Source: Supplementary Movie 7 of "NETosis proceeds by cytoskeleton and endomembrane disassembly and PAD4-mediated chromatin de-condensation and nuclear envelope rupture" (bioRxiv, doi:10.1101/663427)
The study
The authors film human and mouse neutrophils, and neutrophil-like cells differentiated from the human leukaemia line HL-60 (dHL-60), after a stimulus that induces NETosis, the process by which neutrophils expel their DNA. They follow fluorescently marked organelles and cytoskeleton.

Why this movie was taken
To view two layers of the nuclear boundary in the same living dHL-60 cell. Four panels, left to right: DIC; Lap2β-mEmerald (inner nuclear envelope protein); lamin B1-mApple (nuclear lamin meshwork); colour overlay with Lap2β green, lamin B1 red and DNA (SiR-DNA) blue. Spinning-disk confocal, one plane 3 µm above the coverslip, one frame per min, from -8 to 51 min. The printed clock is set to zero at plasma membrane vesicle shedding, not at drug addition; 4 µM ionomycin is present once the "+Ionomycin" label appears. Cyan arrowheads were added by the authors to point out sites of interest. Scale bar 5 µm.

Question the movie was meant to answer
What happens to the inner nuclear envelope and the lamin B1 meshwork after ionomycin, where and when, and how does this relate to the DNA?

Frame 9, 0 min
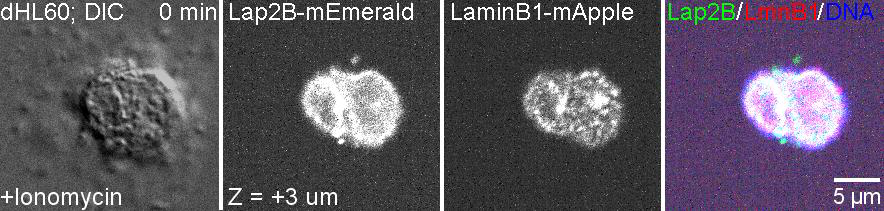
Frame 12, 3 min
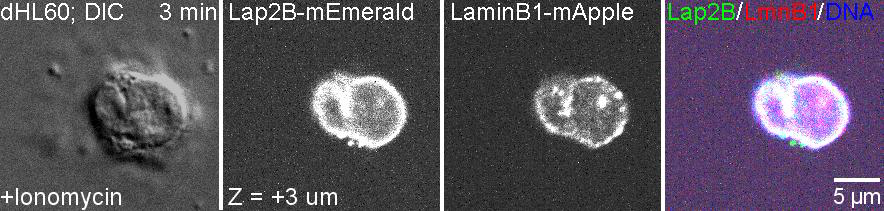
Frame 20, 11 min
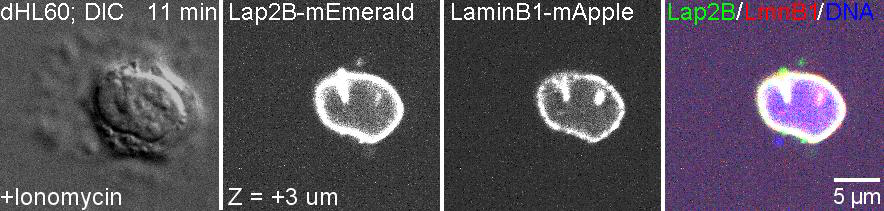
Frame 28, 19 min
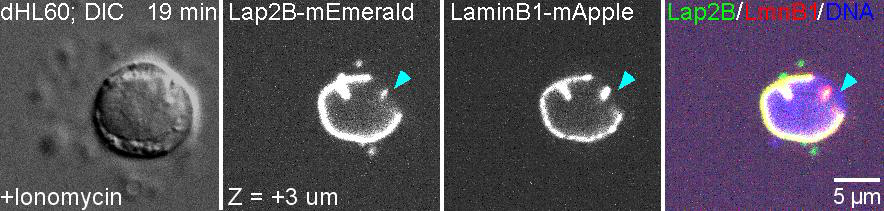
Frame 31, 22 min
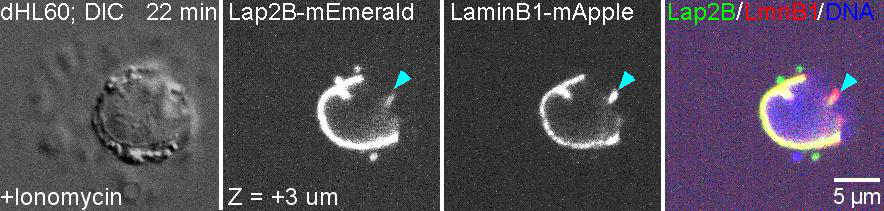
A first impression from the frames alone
A lamin B1-rich spot inside the larger lobe marks the future rupture site about 15 min ahead. Seen: once the nucleus rounds (2 min), a compact lamin B1 spot with variable Lap2β sits just inside one arc of the wall. It stays there through 15 min, and at 17 min both layers open beside it. The spot then lies in the mouth and moves outward. Most of the remaining rim never opens in this plane before the end of the movie. Inference: the spot may be the end of an infolding or a lamina defect that concentrates stress or lacks normal lamin cross-linking, so the breach site may be set by nuclear architecture well before chromatin pushes on it. The other large infolding, the cleft wedge, did not open, so being a fold is not enough. One cell cannot exclude coincidence.

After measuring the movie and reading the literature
Nucleus bursts beside a spot; not a rule
In one neutrophil-like cell a bright spot of nuclear-lining protein, probably the end of a shrinking fold, stays beside one stretch of the nuclear wall for about 15 minutes before that stretch breaks, but only 2 of 7 cells examined show this, so it does not reliably predict the breach.

The test this claim needs first: across cells, does the nucleus first open beside an interior focus more often than chance? The proper test, 3D stacks of many cells, cannot be run here. The version available went against a rule: 2 of 7 rupturing cells fit, or 2 of 5 with an interior structure in view.

In Movie 7 itself the observation holds. An interior lamin B1 spot can be followed in every frame from 1 min through the breach. It sits 15-19 degrees from the nuclear centre for ten minutes and drifts to 31 degrees. At 16 min the wall is whole. At 17 min lamin B1 is lost at 15-25 degrees and Lap2beta at 20-40 degrees, DNA follows, and the gap spreads to both sides. Before this the arc was no dimmer than the rest, though the display is clipped. The spot had closed on the wall from about 1.9 to 1.3 um as the nucleus rounded. Co-location this close has a chance of 0.06-0.16 per cell, and the spot was picked after the outcome.

The spot is probably the end of an envelope fold: a ventral lamin patch precedes it and it carries some Lap2beta. The other fitting cell, in Movie 6, carries no tagged lamin; there a long septum thins to a spot, the wall breaks beside it, and the spot moves out through the gap. That the fold causes or guides the breach is untested.

The contrary cases: in Movie 4 the lamin B1 cell has its spot at 140-174 degrees, which fades, and opens at 50-80 degrees about 20 minutes later. The lamin A cell is ambiguous: its bright body lies away from the breaches, one low arc is 15-20 degrees from a fold base, and the wall at 40 degrees was already thin. An ER-marked dHL60 cell and a human neutrophil break with no spot in view. A mouse neutrophil keeps a central spot while its envelope breaks all round. Later breaches in the Movie 6 Lap2beta cell have no spot, and the Movie 7 wedge never opens.

Figure 2I prints the spot without comment; Figures 2E and 8 treat rupture as one or several points without reference to folds. Neubert and colleagues report local lamin B1 tearing in NETosis and relate the plasma membrane breaking point to nuclear position, but in the passages read not to internal folds. What remains is a two-cell lead in dHL60 cells, not a predictor.

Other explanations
1. Coincidence in a single plane (about 60% as the account of the co-location). For: chance 0.06-0.16 per cell, after-the-fact choice, 2 of 7 cells. Against: both cells with tagged Lap2beta (2 of 2) show it with the same order of events.
2. Tagged-lamin aggregate marking a defect (about 10%). For: the Movie 4 lamin A cell has a bright body that survives nuclear dispersal. Against: the body is in the lower part of the nucleus, while the low-rim arcs after rupture are at 10-30, 90-100 and 150-160 deg; the Movie 6 spot appears with no tagged lamin.
3. A locally thin wall, not a focus, sets the site. In the lamin A cell the rim at 40 deg is already at 0.60-0.65 of the median in frames 22-26, and a low arc follows at 10-40 deg in frames 27-30. But Movie 7 shows no such thinning and the Movie 4 lamin B1 rim shows none by frame 34, so this too is one cell.
4. Any fold is a weak point. Against: the Movie 7 wedge never opens. For, weakly: a lamin A low arc at 100 deg is 15-20 deg from the fold base at about 115-124 deg.
5. Rim curling into the plane (about 10%). Against: separate from the rim for about 15 min.
6. Focus or drift: rejected; both layers and the DNA outflow agree.

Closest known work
PMC6138659 (opened, targeted passages), nearest: in human neutrophils the lamin B1 layer tears on at least one side, often at several sites, and the plasma membrane breaking point is related to the position of the nucleus in the cell. Same: local lamin B1 tearing in NETosis, and geometry linked to a rupture site. Differs: the site analysis is of the plasma membrane, lamin B1 is in fixed cells, and the passages read say nothing about internal foci or folds.
PMC8928808 (opened, targeted passages): high outward curvature dilutes lamin B and favours nuclear rupture in cancer, progeria and heart cells. Differs: no internal lamin-rich fold, not NETosis.
PMC11329780 (abstract only): nuclear polyglutamine aggregates rupture the envelope. PMC11384698 (abstract only): calpain-1 weakens the envelope in NET formation.
PMC7132277, the published version, was not in the open collection.
What is left as new: two dHL60 cells in which a shrinking interior focus lies at the first breach.

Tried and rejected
- Lap2beta-hull segmentation distorted by extranuclear dots; replaced by the lamin B1 hull.
- Automatic low-rim calls fail on the concave Movie 6 outline (false lows throughout); only the change at 95-105 deg from frame 23 and the images were used.
- Gap-to-rim in a check sat at its search limit for Movie 7; re-measured in a check.
- Rim width in the breach sector is inflated by the spot; not used.
- Rim thinning before the breach as a predictor: not found in Movie 7 or the Movie 4 lamin B1 cell, present at 40 deg in the lamin A cell.
- The focus finder in a check missed the large lamin A body; its place is from images.
- The Movie 4 lamin B1 miss could be due to the fold leaving the plane or the nucleus turning; not testable.
- My first report said the lamin A breaches only flank the fold base; measured, one low arc is 15-20 deg from it, so I now call that cell ambiguous.

